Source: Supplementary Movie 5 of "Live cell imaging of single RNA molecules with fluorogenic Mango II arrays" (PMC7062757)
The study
The authors build an array of Mango II aptamers, short RNA sequences that make the dye TO1-Biotin fluoresce when it binds, and test it as a tag for imaging RNA in cells. They compare it with the established MS2 tag, in which RNA stem loops are bound by a coat protein fused to a fluorescent protein.

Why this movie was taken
It is part of a side-by-side test of the two tags on one RNA. Living Cos-7 cells express a doxycycline-inducible RNA carrying 24 Mango II aptamers next to 24 MS2 stem loops. Left, green: TO1-B (200 nM), reporting the Mango array. Right, red: NLS-tdMCP-mCherry, which binds the MS2 loops; it carries a nuclear localisation signal and fluoresces whether bound or not. Widefield imaging, 226 ms per frame, the two colours taken one after the other; clock in min:sec. A blue trace is a track computed with TrackMate. Scale bar 2 µm by the movie description, although a related figure panel gives 4 µm.

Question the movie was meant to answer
What can be seen of the tagged RNA in each channel, does it move, and how do the two channels compare over time?

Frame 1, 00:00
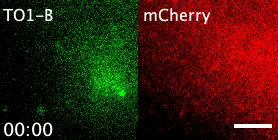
Doxycycline has made this Cos-7 cell transcribe an RNA that carries two tags in tandem, so each full-length molecule can report itself twice. Its 24 folded Mango II aptamers hold TO1-Biotin rigid and switch on the dye's fluorescence, while its 24 MS2 loops recruit tdMCP-mCherry. The coat protein fluoresces even when unbound, and its NLS draws the free pool into the nucleus, so an RNA stands out only where enough coat proteins crowd onto its loops to rise above that pool. Following both tags will test whether they mark the same particle and whether it diffuses, stays tethered or is transported.

At the start, TO1-B shows one compact, bright focus at the edge of a diffuse haze, and a much fainter focus out in the dim region. mCherry is a broad gradient without a clear partner for the bright focus. Its brighter side is probably the nucleus or blur from it, and the dim side cytoplasm. A barely visible mCherry speck lies at the position of the faint TO1-B focus, before any track is drawn there, making that a candidate dual-tagged RNA, though it barely exceeds the noise of one frame. The bright focus could be clustered RNA or dye held in a compartment. The haze probably combines out-of-focus RNA with nonspecifically bound dye. One frame cannot show movement.

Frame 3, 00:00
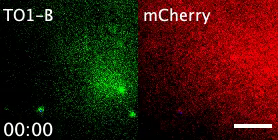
The tagged RNA particles probably behave differently over this half second or so. The faint peripheral particle stays almost where it was, and its Mango signal becomes more compact. A small mCherry speck beside the track start, clearest partway through the interval, matches its position, which strengthens the case that one RNA particle carries both dye-loaded aptamers and bound coat protein. That speck is now hard to separate from the overlay, so mCherry barely outlines the particle while TO1-B shows it easily.

The bright focus shifts by a few tenths of a micrometre at most and partly returns, as expected for a confined or tethered particle rather than directed transport. Another TO1-B focus appears at the edge of the view and shifts slightly inward; it probably diffused in from the side, though it may also have risen into focus. Neither has a clear mCherry partner. Coat-protein background could be hiding one, or these foci may be dye bound elsewhere.

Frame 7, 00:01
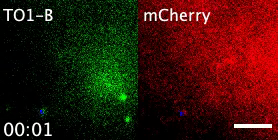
The freer TO1-B particles are now moving away from their starting points, while the tracked peripheral particle stays confined. The focus beside the haze travels about 0.4 µm by the 2 µm scale bar (twice that by the 4 µm value), always away from the haze but with sideways jitter. The edge focus moves inward unevenly, reversing once. My earlier reading of the brighter focus as tethered now looks too strong. Slow diffusion of a large RNA particle in crowded cytoplasm explains this well; under a second of steady drift is too short to claim motor transport. The unequal displacements, with the haze in place, argue against stage drift alone.

The tracked particle wanders only about 0.1-0.2 µm, probably because it is anchored or trapped. Its TO1-B signal weakens, perhaps through focus change or dye bleaching, though the overlay hides part of it. mCherry still shows a speck there at the end, supporting dual tagging. No single frame gives the brighter focus a secure mCherry partner, but averaged over these frames mCherry brightens at its position more than at any spot around it, so it probably carries coat protein too.

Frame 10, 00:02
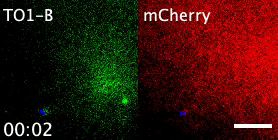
The bright TO1-B particle is probably diffusing, because it no longer moves steadily away from the haze. It steps back toward it, returns, then moves outward again in steps of about 0.2-0.3 µm by the 2 µm bar, for a net shift of about 0.2 µm. These reversals weaken the case for motor transport. The other mobile focus swings outward and back, then disappears within a single frame while still nearly as bright as before. It probably left the focal plane; gradual bleaching or unfolding of its aptamers would be unlikely to switch it off so abruptly.

mCherry now gives a weak brightening at the bright particle in successive frames. This strengthens the match, so that particle is probably also dual-tagged RNA, largely masked by free coat protein. A broader mCherry patch nearer the presumed nucleus shifts and fades without a distinct TO1-B partner, and may be out-of-focus particles or uneven coat protein. The tracked particle stays confined, with TO1-B still visible beside the overlay.

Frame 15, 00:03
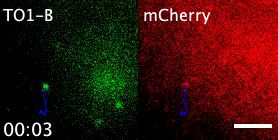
The tracked RNA particle has probably been picked up by a microtubule motor. After barely moving, it runs about 1.3 µm in about 0.9 s in one direction along the dim periphery, with slight sideways wobble and no reversal, at 1.2-2 µm/s by the 2 µm bar (double by the 4 µm value). Diffusion rarely gives so straight a run. Dynein averages about 1.2 µm/s in living HeLa cells (PMC13016606), but the motor and its track are unseen here. My "anchored or trapped" reading therefore describes a pause, not a permanent state.

mCherry travels with TO1-B throughout, strong evidence that one particle carries both tags. Its slight lead probably reflects the delay between exposures. The mCherry speck remains weak above free coat protein, whereas TO1-B is easily followed.

Near the haze, the bright particle dims and is lost, and a focus later reappears nearby; another emerges and drifts outward with jitter. Diffusion in and out of focus fits, but identities across the gap are uncertain. These different motions rule out stage drift as the cause of the run. The haze stays in place but has lost about a quarter of its brightness since the start, probably through dye bleaching, while the tracked focus has not dimmed.

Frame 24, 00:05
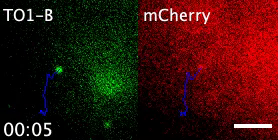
The tracked RNA particle slows to the end of its run, pauses, then sets off on a new course, probably by changing microtubules at a crossing or by detaching and re-engaging. It first covers another 0.7 µm or so while slowing from about 1.5 to 0.7 µm/s (2 µm bar), stalls for a frame or two, slips back 0.2-0.3 µm and creeps sideways. It then speeds up obliquely toward the brighter, presumably nuclear side. Run-pause-run behaviour fits intermittent motor binding, but the second run is so far too short to exclude diffusion.

mCherry follows the turns. Its offset from TO1-B also appears to change direction with the motion, as expected from the delay between exposures rather than fixed misalignment. Yet the mCherry speck becomes harder to see from the pause onward, partly under the overlay and then as the particle enters denser free coat protein, while TO1-B stays bright because unbound dye is nearly dark.

Near the haze one untracked TO1-B focus disappears; lower down, another fades almost completely before a sharp focus appears, again suggesting axial movement.

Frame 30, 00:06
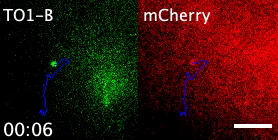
The tracked RNA particle reverses, probably because opposing motors trade places or it switches to another microtubule. It runs about 0.75 µm toward the presumed nucleus at 1.6-1.7 µm/s (2 µm bar), turns sharply within one or two frames, then heads back outward. The return slows steadily from about 1.4 to 0.7 µm/s and lies up to about 0.3 µm from the outbound path, which favours a different track over simple backtracking. The extended straight second run makes diffusion alone less likely than my earlier note allowed, although no motor or microtubule is visible.

Both tags reverse together. mCherry leads on the way in, switches sides at the turn and nearly coincides with TO1-B as the particle slows, again matching the exposure delay. The mCherry speck almost vanishes at the turn and clears as the particle leaves the denser free coat protein; TO1-B stays visible throughout.

The lower TO1-B focus dims, sharpens and fades again. An elongated focus then appears at the haze edge, probably RNA moving during exposure or two neighbouring particles.

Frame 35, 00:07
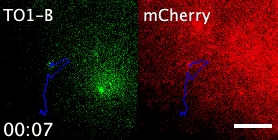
The tracked RNA particle has stopped travelling. Its outward run ends in a pause of about a second, during which it makes steps of 0.1-0.25 µm in changing directions with no net progress (2 µm bar). It has probably lost motor drive and stays loosely tethered, or is caught between opposing motors. Its TO1-B signal stays bright through most of the pause, then drops sharply at the end, perhaps through axial movement, though the overlay covers part of it. Its mCherry speck fades sooner and becomes hard to separate from free coat protein and the track.

The elongated TO1-B focus at the haze edge becomes one compact particle, so blur from motion or defocus now seems likelier than two neighbours. It moves outward along the haze edge for about three frames, then turns into the haze, shifting roughly 0.8 µm overall. Diffusion or a brief transport episode could explain this. In single frames its mCherry partner is faint and variably placed, but averaged along its path mCherry brightens at its position well above the surroundings, so it is probably dual-tagged RNA.

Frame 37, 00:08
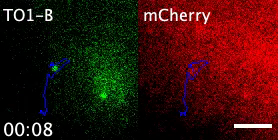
The tracked RNA particle is probably still weakly engaged or loosely tethered. After staying put for one more frame, it makes a single step of about 0.3 µm (2 µm bar) back toward the start of its earlier inward path. One step cannot separate renewed motor pulling from diffusion. Its TO1-B signal returns as a compact spot once it leaves the densest overlay, so the earlier drop was not irreversible bleaching or loss of dye; overlay or defocus explains it better. A weak mCherry patch lies at or slightly ahead of the step, but the track covers much of it.

The haze-edge particle moves about 0.35 µm over two steps, now away from the haze centre, so its turn inward did not last and diffusion remains sufficient. An mCherry speck stays within roughly 0.2 µm of it in successive frames and shifts with it, though with a variable offset. This strengthens the earlier tentative match: it is probably dual-tagged RNA, barely rising above free coat protein.

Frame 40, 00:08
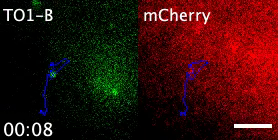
The tracked RNA particle is probably loosely tethered or weakly engaged by a motor. It makes two steps of about 0.3 µm (2 µm bar), the first sideways and the second outward, with almost no movement between them. It nears the point where its first long run ended, but so short a stop-start path also fits confined diffusion. Its TO1-B signal dims and returns, partly under the overlay; a weak mCherry patch remains nearby.

The haze-edge particle reverses again and moves about 0.6 µm into the haze, mostly in its last two steps. A second TO1-B focus appears briefly ahead of it, so an identity swap is possible. mCherry brightening stays within 0.1-0.35 µm and lies ahead of the movement, as the exposure delay predicts, which strengthens the dual-tag reading, although another mCherry speck nearby keeps it uncertain.

Another TO1-B focus flickers into view in the dim periphery, probably RNA entering the plane, without a clear mCherry partner.

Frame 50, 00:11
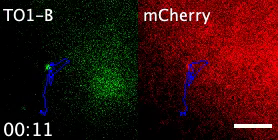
The tracked RNA particle has probably re-engaged a motor. It first slips back about 0.5 µm (2 µm bar), mostly in small steps, alongside the path of its first run. It then reverses and covers about 0.8 µm in nearly a straight line over the last three steps, in the direction of that first run, starting near 1.7 µm/s and slowing to about 0.7 µm/s. Opposing motors or a switch of microtubule could explain this; a run this short cannot exclude diffusion alone, though its straightness argues against it. The slip also makes firm tethering during the pause less likely.

TO1-B follows it throughout. mCherry is hidden under the track early in the slip, shows as a speck toward its end, then lies slightly ahead during the reversal and nearly beside TO1-B at the end, again supporting one dual-tagged particle.

The haze-edge particle drifts, crosses about 0.8 µm toward the dim periphery, then vanishes in one frame while still bright, so loss of focus is likelier than gradual bleaching. Averaged along its path, mCherry brightens at its position well above the surroundings, so it is probably dual-tagged RNA even though single frames are unconvincing. A faint TO1-B focus persists near the track start, without a clear partner.

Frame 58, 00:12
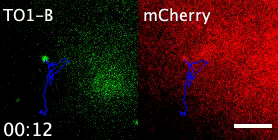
The tracked RNA particle does not sustain its fast reversal: it slows and creeps onward. It advances about 0.3 µm (2 µm bar) over the first three frames, roughly 0.5 µm/s, then only another 0.2 µm over the next five, slanting farther out into the dim periphery. The reversal therefore looks like a brief run that ends within about a second. A motor stalling against drag or an opposing motor would fit, but so would slow diffusion after release. The particle has nonetheless passed beyond the end of its first run.

TO1-B stays compact and bright as the particle clears the overlay, supporting masking or defocus as the cause of earlier dimming. mCherry now gives its most consistent speck so far, in every frame and within about 0.1-0.15 µm of TO1-B. The particle has left both the track and the denser free coat protein, and at this slow speed the two exposures catch it in nearly the same place. This makes dual tagging of this particle hard to doubt.

Faint TO1-B foci come and go nearby, and one sharpens at the edge of view on the haze side. They are probably RNA crossing the focal plane, but have no clear mCherry partners.

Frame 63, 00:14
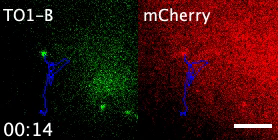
The tracked RNA particle is probably held in the outer cytoplasm and advances only in small steps. It stays put for two frames, moves about 0.15 µm in one step (2 µm bar), then creeps another 0.1 µm or so outward. The net speed of roughly 0.2 µm/s is well below its earlier runs. Slow diffusion or weak, intermittent motor pulling against drag would both explain this, so active transport is not demonstrated here.

Both tags remain on it: mCherry keeps a small speck within about 0.1 µm of the bright TO1-B spot in every frame. The speck stands out because free coat protein is sparser here and slow movement makes the exposure delay matter little.

Below the haze, two TO1-B foci emerge and sharpen, probably as RNA enters the focal plane. One jumps about 0.5 µm toward the dim periphery and drifts on; the other shifts sideways and partly back, as in diffusion. A faint mCherry speck finally lies about 0.2 µm from the first, a tentative match. A third focus appears at the edge of view.

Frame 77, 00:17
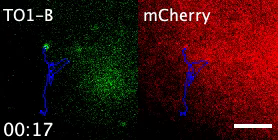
The tracked RNA particle is probably still held in the outer cytoplasm. It creeps outward by about 0.25 µm (2 µm bar) in roughly the first second, then slows further and edges another 0.1-0.2 µm, slanting toward the haze side. Its net speed of about 0.15 µm/s resembles the previous interval. Loose tethering, or slow diffusion in crowded cytoplasm, explains this without a motor, though weak pulling against drag is not excluded.

TO1-B remains compact on it. The mCherry speck stays within about 0.1 µm and is clear for most of the interval, but is faint by the end, again barely above free coat protein.

The other RNA particles are more mobile. The focus below the haze reverses its outward drift, jumps about 0.5 µm along the haze margin, blinks out for a frame, returns inside the haze and is then lost. Averaged over its appearances, mCherry brightens at its position clearly above the surroundings, so it is probably dual-tagged. The edge focus jitters, then steps outward about 0.5 µm and dims, probably through defocus. Faint, broad TO1-B foci appear on the far side of the haze, without clear mCherry partners; their identities between frames are uncertain.

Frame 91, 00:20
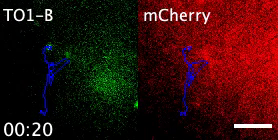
The tracked RNA particle is probably still loosely tethered in the outer cytoplasm, now wandering rather than creeping outward. It edges about 0.2 µm toward the presumed nuclear side (2 µm bar), dips back by a similar amount and partly returns, which confined diffusion explains without a motor. Its mCherry speck accompanies it through most of the interval; both signals are weaker at the end, partly under the overlay.

A second TO1-B particle comes into focus at the haze margin and drifts about 0.4 µm toward the tracked one, then blurs and dims, probably by defocus. A broad mCherry patch strengthens and fades alongside it, mostly within 0.4 µm, so it is probably dual-tagged too, though the patch's width suggests defocus or additional coat protein.

A faint particle enters from the dim periphery, shifts about 0.7 µm inward within half a second, then slows. mCherry is faint in single frames, but averaged over the particle's appearances it brightens well above the surroundings at its position, where free coat protein is sparse. It is therefore a second mobile particle that very probably carries both tags. Its motion could be brief transport or diffusion. The earlier lower-edge focus is lost; another appears later, identity uncertain.

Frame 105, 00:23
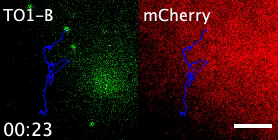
The tracked RNA particle has probably re-engaged a motor after its long pause. It barely moves for the first second or so, then runs about 1.1 µm (2 µm bar) in roughly 1.8 s, obliquely along the margin of the denser free coat protein, with one bend and no visible reversal. Its average speed, near 0.6 µm/s, is about half that of the fastest earlier runs and uneven, from about 0.4 to 1.2 µm/s between frames, so more drag, opposing pull or a different motor could be involved. The "loose tethering" was therefore temporary, as in the first pause. TO1-B stays bright and compact, while a weak mCherry speck sits at the advancing track tip.

The haze-margin particle moves about 0.6 µm toward the haze, turns and drifts back outward, which fits diffusion. The broad mCherry patch does not follow it, weakening my dual-tag reading. The faint peripheral particle continues inward by about 0.6 µm and is lost near the tracked one.

Below the haze, a TO1-B focus sharpens, jumps about 0.75 µm in one frame, blurs, vanishes for three frames and then sharpens again about 0.5 µm from where it was last sharp. Axial movement is probable if it is the same RNA. It has no secure mCherry partner.

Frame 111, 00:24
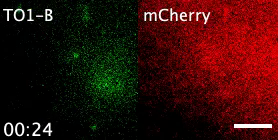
The tracked RNA particle keeps running, so motor-driven transport remains the best explanation. It covers about 1.1 µm (2 µm bar) in five steps with no reversal, at first near 1.1 µm/s, faster than my earlier 0.7 µm/s, and then slows. It next turns outward and appears as a streak, probably from movement during exposure, though defocus may contribute.

mCherry shows a streak at nearly the same place just as the track overlay ends. This is strong evidence that one particle carries both tags, because the overlay cannot explain it. Its contrast is still poor above free coat protein.

The haze-margin particle drifts about 0.6 µm along the haze, then partly returns, which fits diffusion. Faint mCherry comes within about 0.2 µm of it twice, so dual tagging is again plausible but tentative.

Below the haze, the TO1-B focus fades and recovers repeatedly, favouring axial movement over bleaching; it has no clear mCherry partner.

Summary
Doxycycline-induced RNA in this Cos-7 cell reports itself twice: its Mango aptamers switch on TO1-B, and its MS2 loops bind tdMCP-mCherry, which also fluoresces when free. One tracked particle carries both signals. It stays confined until about 00:02, then runs about 2 µm in nearly a straight line, at 1.2-2 µm/s around 00:03 and slowing to a stop by 00:04 (2 µm bar). It changes course at 00:05, reverses before 00:06, and stalls from 00:07 to 00:08. It slips back about 0.5 µm, makes a short run of about 0.9 µm at 00:10-00:11, then creeps or wanders in the outer cytoplasm until about 00:21. It then runs again, about 2 µm in total, until 00:24. The runs are close to straight, with displacement growing in step with time, whereas the pauses show little or slow net movement. Intermittent motor engagement probably drives the runs, separated by loose tethering or slow diffusion. Particles near the haze mostly move in reversing steps and appear or vanish, as expected for diffusion through the focal plane. The haze stays in place, so stage drift does not explain these motions, but it loses nearly half its brightness. Foci here span as many pixels as in the companion whole-cell movie with its 10 µm bar. If the pixel size is the same, the bar is about 4 µm and all distances and speeds double.

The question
The movie answers this largely. TO1-B clearly shows compact foci that move, and the tracked one can be followed almost throughout. mCherry shows a weaker partner that shares its runs and turns. It is clearest from 00:11 to 00:16, where the particle is clear of the overlay and of denser coat protein, and the matching streaks at 00:24 agree. Small offsets fit the delay between exposures. Other mCherry partners are unconvincing frame by frame, but averaging along the paths of several untracked TO1-B particles brings out mCherry at their positions, notably the bright particle at the start, the haze-edge particle (00:06-00:10) and the peripheral particle (00:18-00:20). TO1-B leaking into the mCherry channel is unlikely: foci in the companion cell whose Mango RNA lacks MS2 loops show no such signal. Mango therefore gives better contrast here, because unbound dye is nearly dark while free coat protein is not. A few particles in one cropped view cannot give a colocalisation rate, and neither RNA copy number nor general tag performance can be judged.

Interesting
1. The tracked particle alternates runs, pauses and reversals. Opposing motors, microtubule switching or hitchhiking on an organelle could explain this. Dynein averages about 1.2 µm/s in HeLa cells (PMC13016606), which suits the 2 µm bar; doubled speeds would be unusually fast. I am fairly confident that transport occurs, but not of its mechanism. Imaging labelled microtubules and organelles, depolymerising microtubules with nocodazole, and inhibiting dynein or kinesin would test it.

2. Some TO1-B foci, mainly brief ones below the haze, still lack a secure mCherry partner. Since averaging uncovers partners for others, masking by free coat protein seems likeliest, with moderate confidence. RNA fragments, poorly occupied MS2 loops or dye bound elsewhere remain possible. Simultaneous two-colour imaging, two-probe single-molecule FISH, and cells without doxycycline or the Mango array would separate these.

3. The TO1-B haze has no matching mCherry shape and fades, fastest in the first few seconds, while compact foci continue to appear bright. Bleaching of dye that is poorly replenished, perhaps held by a perinuclear compartment, or of out-of-focus RNA could explain this; I am unsure which. Clipping of the brightest foci limits the comparison. Optical sectioning, a nuclear stain, organelle markers and dye-only controls would distinguish them.

